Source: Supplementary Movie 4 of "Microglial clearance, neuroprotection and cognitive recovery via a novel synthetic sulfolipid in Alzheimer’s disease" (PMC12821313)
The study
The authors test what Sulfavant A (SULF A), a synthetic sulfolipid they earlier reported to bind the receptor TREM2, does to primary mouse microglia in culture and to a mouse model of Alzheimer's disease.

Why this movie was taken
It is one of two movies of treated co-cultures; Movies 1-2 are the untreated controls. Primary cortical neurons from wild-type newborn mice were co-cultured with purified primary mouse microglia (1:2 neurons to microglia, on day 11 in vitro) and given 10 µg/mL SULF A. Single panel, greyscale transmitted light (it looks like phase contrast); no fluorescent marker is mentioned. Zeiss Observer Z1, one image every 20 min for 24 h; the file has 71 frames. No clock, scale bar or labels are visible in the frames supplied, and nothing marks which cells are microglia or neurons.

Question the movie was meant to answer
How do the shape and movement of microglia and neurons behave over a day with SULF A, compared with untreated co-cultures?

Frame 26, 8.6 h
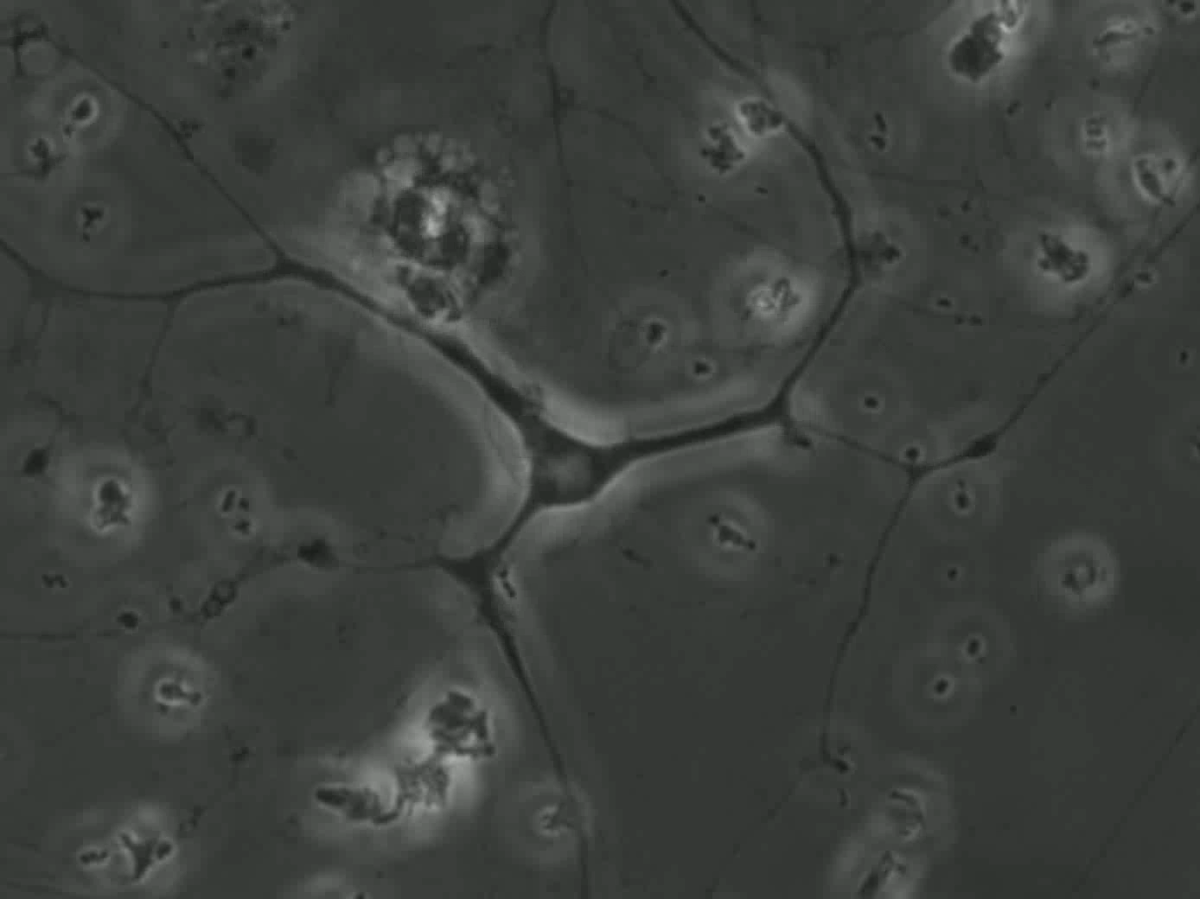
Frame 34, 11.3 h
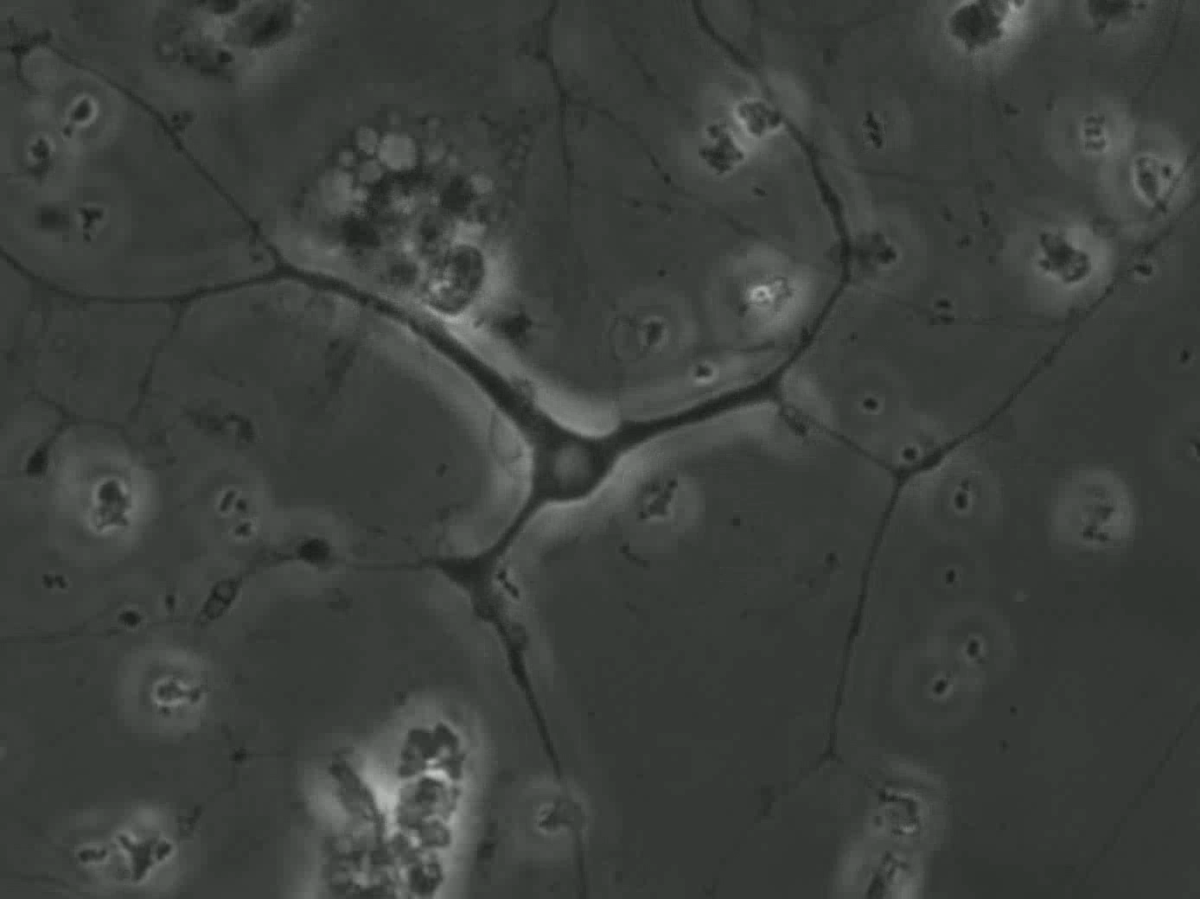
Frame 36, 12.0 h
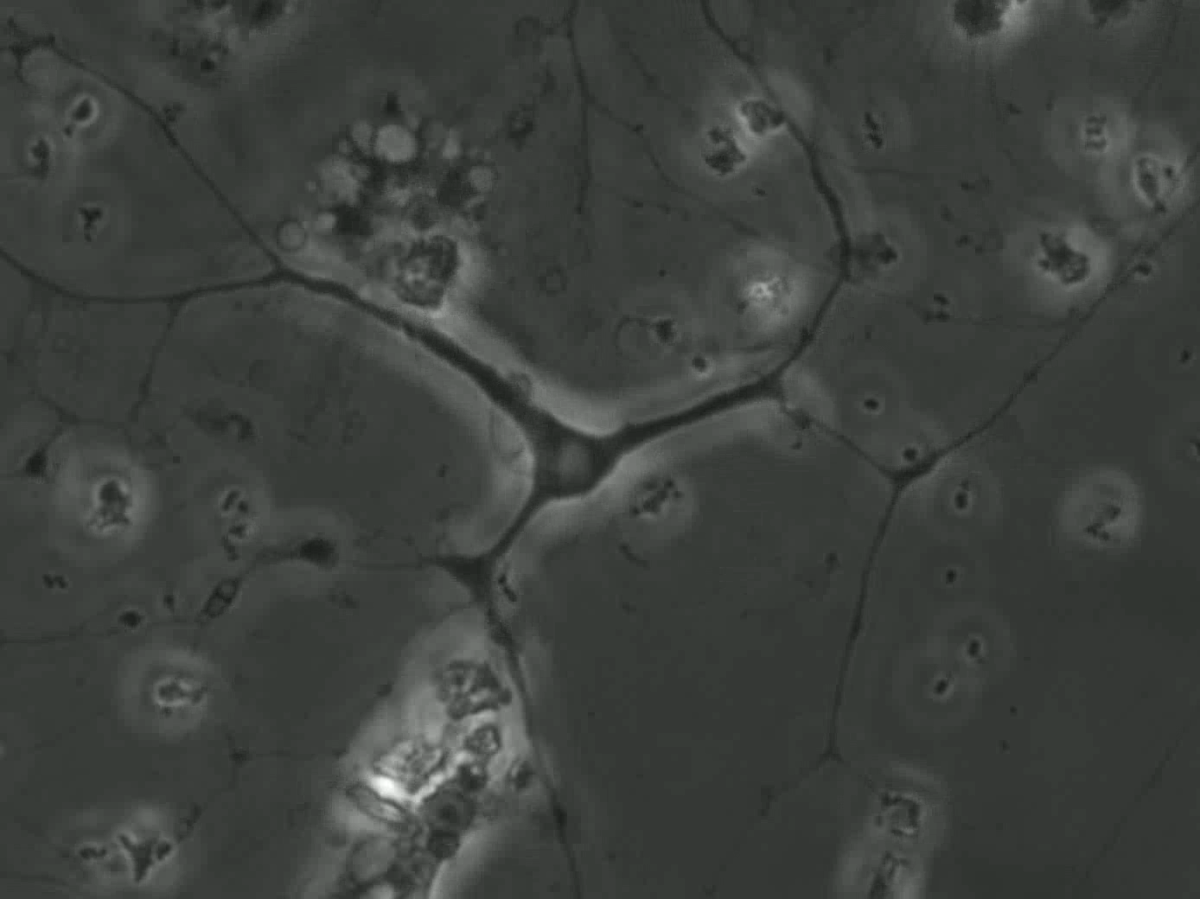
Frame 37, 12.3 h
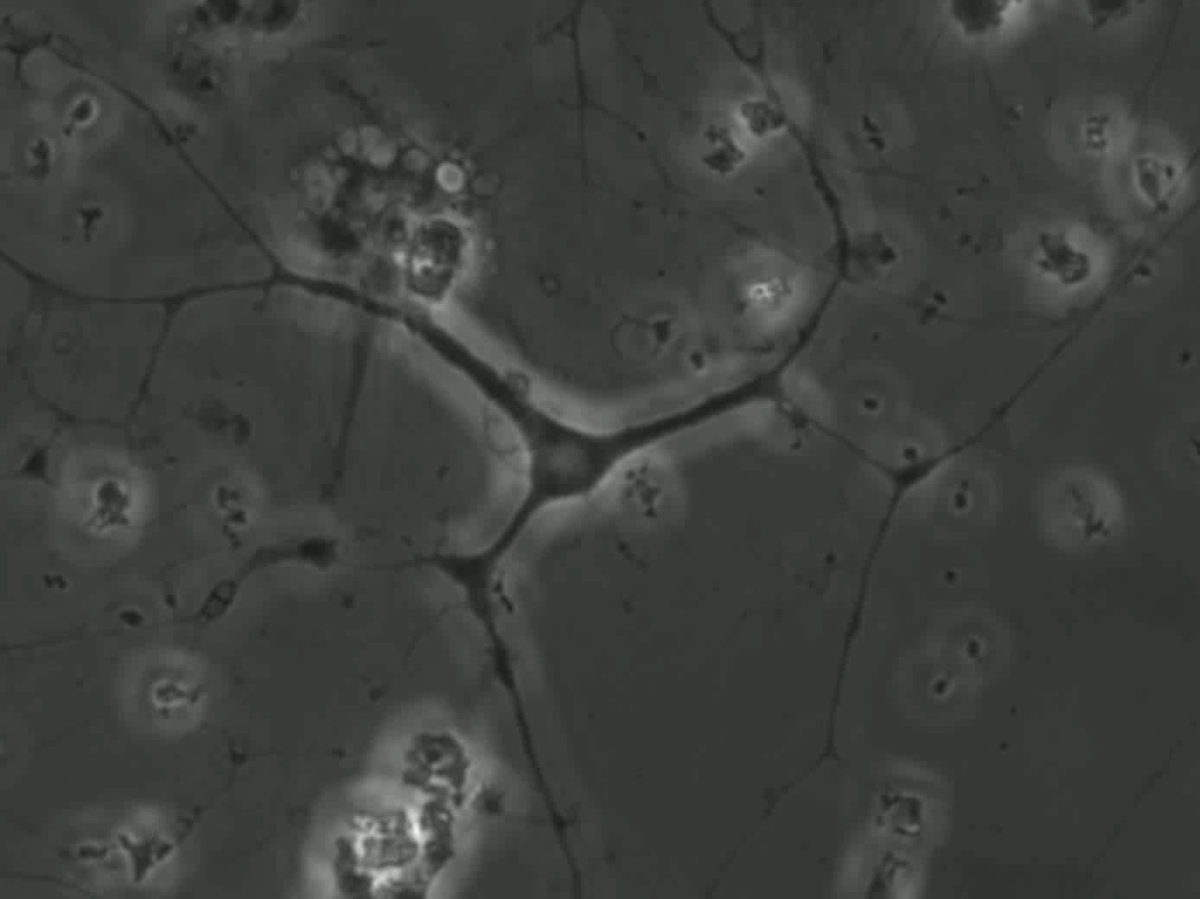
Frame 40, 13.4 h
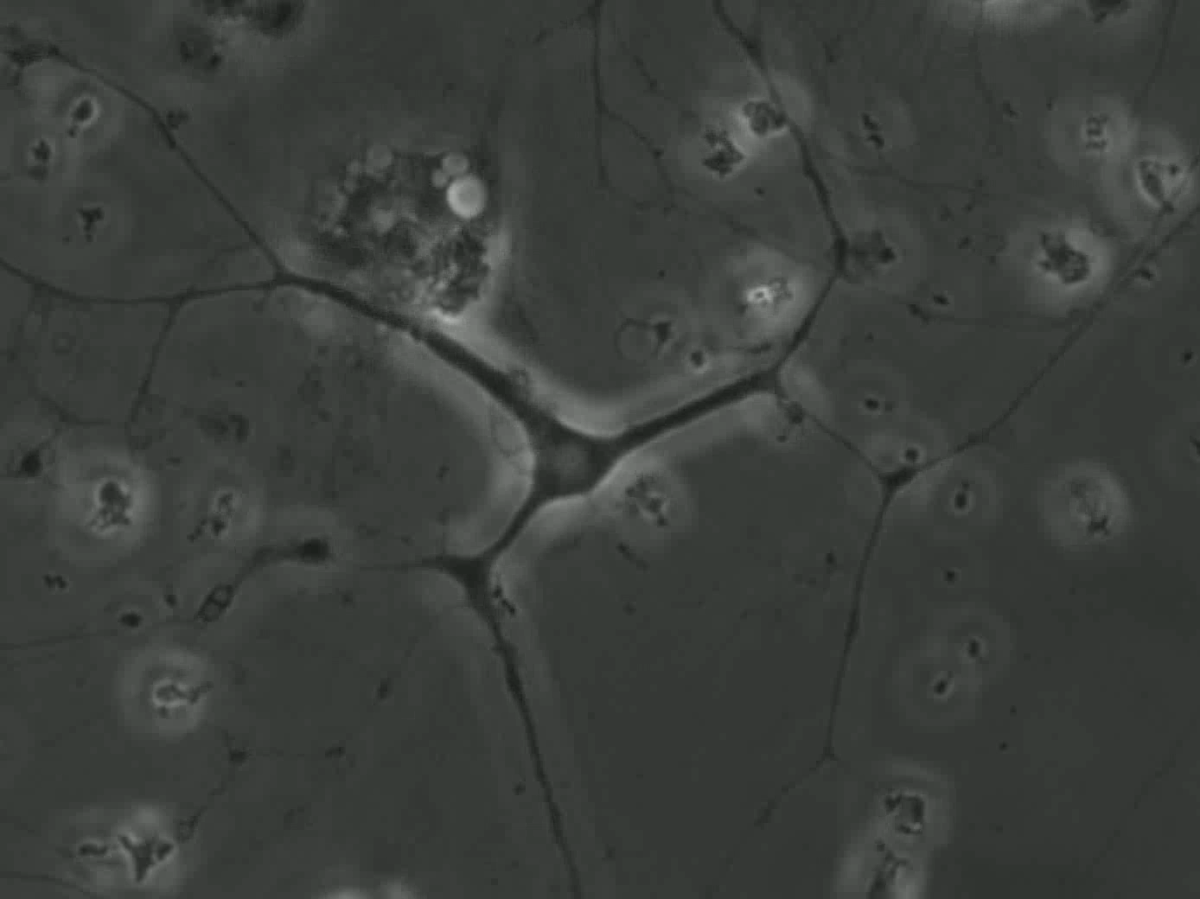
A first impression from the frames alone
A phagocyte sheds a large granular mass just before it crosses a neurite and does not take it along. Seen: a compact granular oval forms inside or against the cell from about 8.6 h, stays with it until 13.4 h, and parts with its own halo by 13.7-14.4 h. The ringed nucleus-like body and most vacuoles then move to the far side, and the mass stays against the neurite to 24.0 h. Established: macrophage-lineage cells can expel undigested cargo, and entotic or engulfed cells can escape alive. Inference: the load was dumped, or a living cell was released, when the carrier had to pass an obstacle. Alternatively the oval was always a separate small cell touching the phagocyte. Unloading beside a neuron would mean that debris collection here is partly relocation rather than removal.

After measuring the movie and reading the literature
Scavenger cells part from large granular clumps
Two scavenger cells, one in each of two movies of treated mouse brain-cell cultures, held a large granular clump and then parted from it; whether the clump had ever been inside them, and why they parted, is untested.

The deciding tests cannot be run on these files: there is no membrane, acid or nuclear label and only one focal plane. Whether the clump was ever inside the phagocyte, whether it was alive, and whether the neurite caused the parting all remain untested.

What is seen is narrower. A vacuole-filled phagocyte parts from a granular clump of about 55 by 70 pixels between 13.4 and 13.7 h. Its ringed, nucleus-like body crosses the neurite between 15.4 and 16.1 h, and the clump stays on the original side to 24 h. Across four movies I count two cells that hold a clump and then part from it, one in each treated movie. One parts at a neurite, the other in the open (Movie 3, frames 44-51). A further Movie 3 case at a neurite (frames 13-17) is excluded because the mass was on the neuron before that cell arrived. The controls show none in the sampled frames, but no comparable cell either, so nothing follows about the drug.

The first account needs correcting. A haloed dark clump is present from about 4.5 h and probably becomes the oval, though I could not track it through 7.9-9.3 h. Its halo was bright before separation, so it does not mark expulsion. A second dark body and some vacuoles also stay behind.

The best reading, at about one in two, is debris held at the surface or in an open cup that came loose as the cell moved. In its favour, another debris cluster closes on the same phagocyte late in the movie and looks external. Against it, the clump lies within the cell outline with a pale surround at 8.6-9.6 h, as if in a vacuole, and it changes shape and shifts after separation. A living second cell therefore stays possible; against that, no nucleus is visible, it does not migrate away, and similar filaments in Movie 3 outlast the clump there.

A relay, in which another cell collects the abandoned clump, has one candidate in Movie 3 (frames 55-65) and none here, with piece identity untracked.

In the parts I read, the paper reports motility and phagocytosis-like invaginations, not loss of cargo; Fig. 2C shows other fields, and the end of Supplementary Methods was not reached. Direct passing of corpses between glia is the nearest known result. One zebrafish study never saw vacuole-containing microglia lose that state. What is left as new is small: two unlabelled cells that walk away from a clump.

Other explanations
(a) Expulsion of fully engulfed material, about 0.2. For: pale vacuole-like surround in frames 26-29. Against: a haloed clump protrudes at the edge in frames 14-23; free-side halo precedes separation. Required test, an acidic-compartment label, not available.
(b) A second living cell, or an engulfed cell released alive, about 0.2. For: shape change and position shifts; fine filaments above it from frame 48; mean frame-to-frame similarity 0.81 against 0.92-0.95 for static debris, though that tracker drifted off target. Against: no nucleus visible; no migration away; similar-looking filaments near the Movie 3 clump outlast it.
(c) Still a trailing part of the same phagocyte, about 0.1. For: vacuoles line the near side of the neurite until about frame 59 and bright granules remain to frame 66; no membrane label. Against: the nucleus and most vacuoles leave and no bridge is visible by 24 h.

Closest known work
Nearest opened: PMC10820749 (passages). Zebrafish retina; dying cells pass from Müller glia to microglia, with cargo splitting, wrestling and lateral passing. Same: a phagocyte gives up a corpse. Differs: in vivo, labelled, direct contact. Left as new: only that a phagocyte in this culture walks off and the clump stays alone, in 2 unlabelled cells.
PMC8527836 (opened, passages): microglia pass alpha-synuclein fibrils through thin connections. Differs: small aggregates, cell to cell.
PMC11524473 (opened, passages): zebrafish microglia that contained vacuoles were never seen to lose that state (n = 12 cells), and shedding of microglial debris was not seen in 24 h. This runs against easy unloading, though the label marks microglial debris, not cargo.
PMC12997214 (opened, passages): microglia digest oversized objects outside the cell and can release endocytosed contents. Differs: no carrying or abandoning.
PMC7612538 (opened): fly macrophage corpse clearance; no dropping found in the passages searched.
PMC3430864 (not opened, abstract): macrophages expel living Candida and survive.

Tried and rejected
Against or not for the reading: halo as a mark of expulsion failed; similarity tracking favoured a changing, not static, oval but drifted off target; tracking over frames 26-40 slid onto the neurite and was discarded; nuclear tracking from about frame 62 discarded; Movie 3 frames 13-17 dropped as a carry event; neurite trigger not supported by the open-space event. Filaments as proof of a living cell: rejected, similar ones outlast the Movie 3 clump. Drug effect: not testable, two fields per arm and no comparable control cells. Splice or drift artefact: rejected.

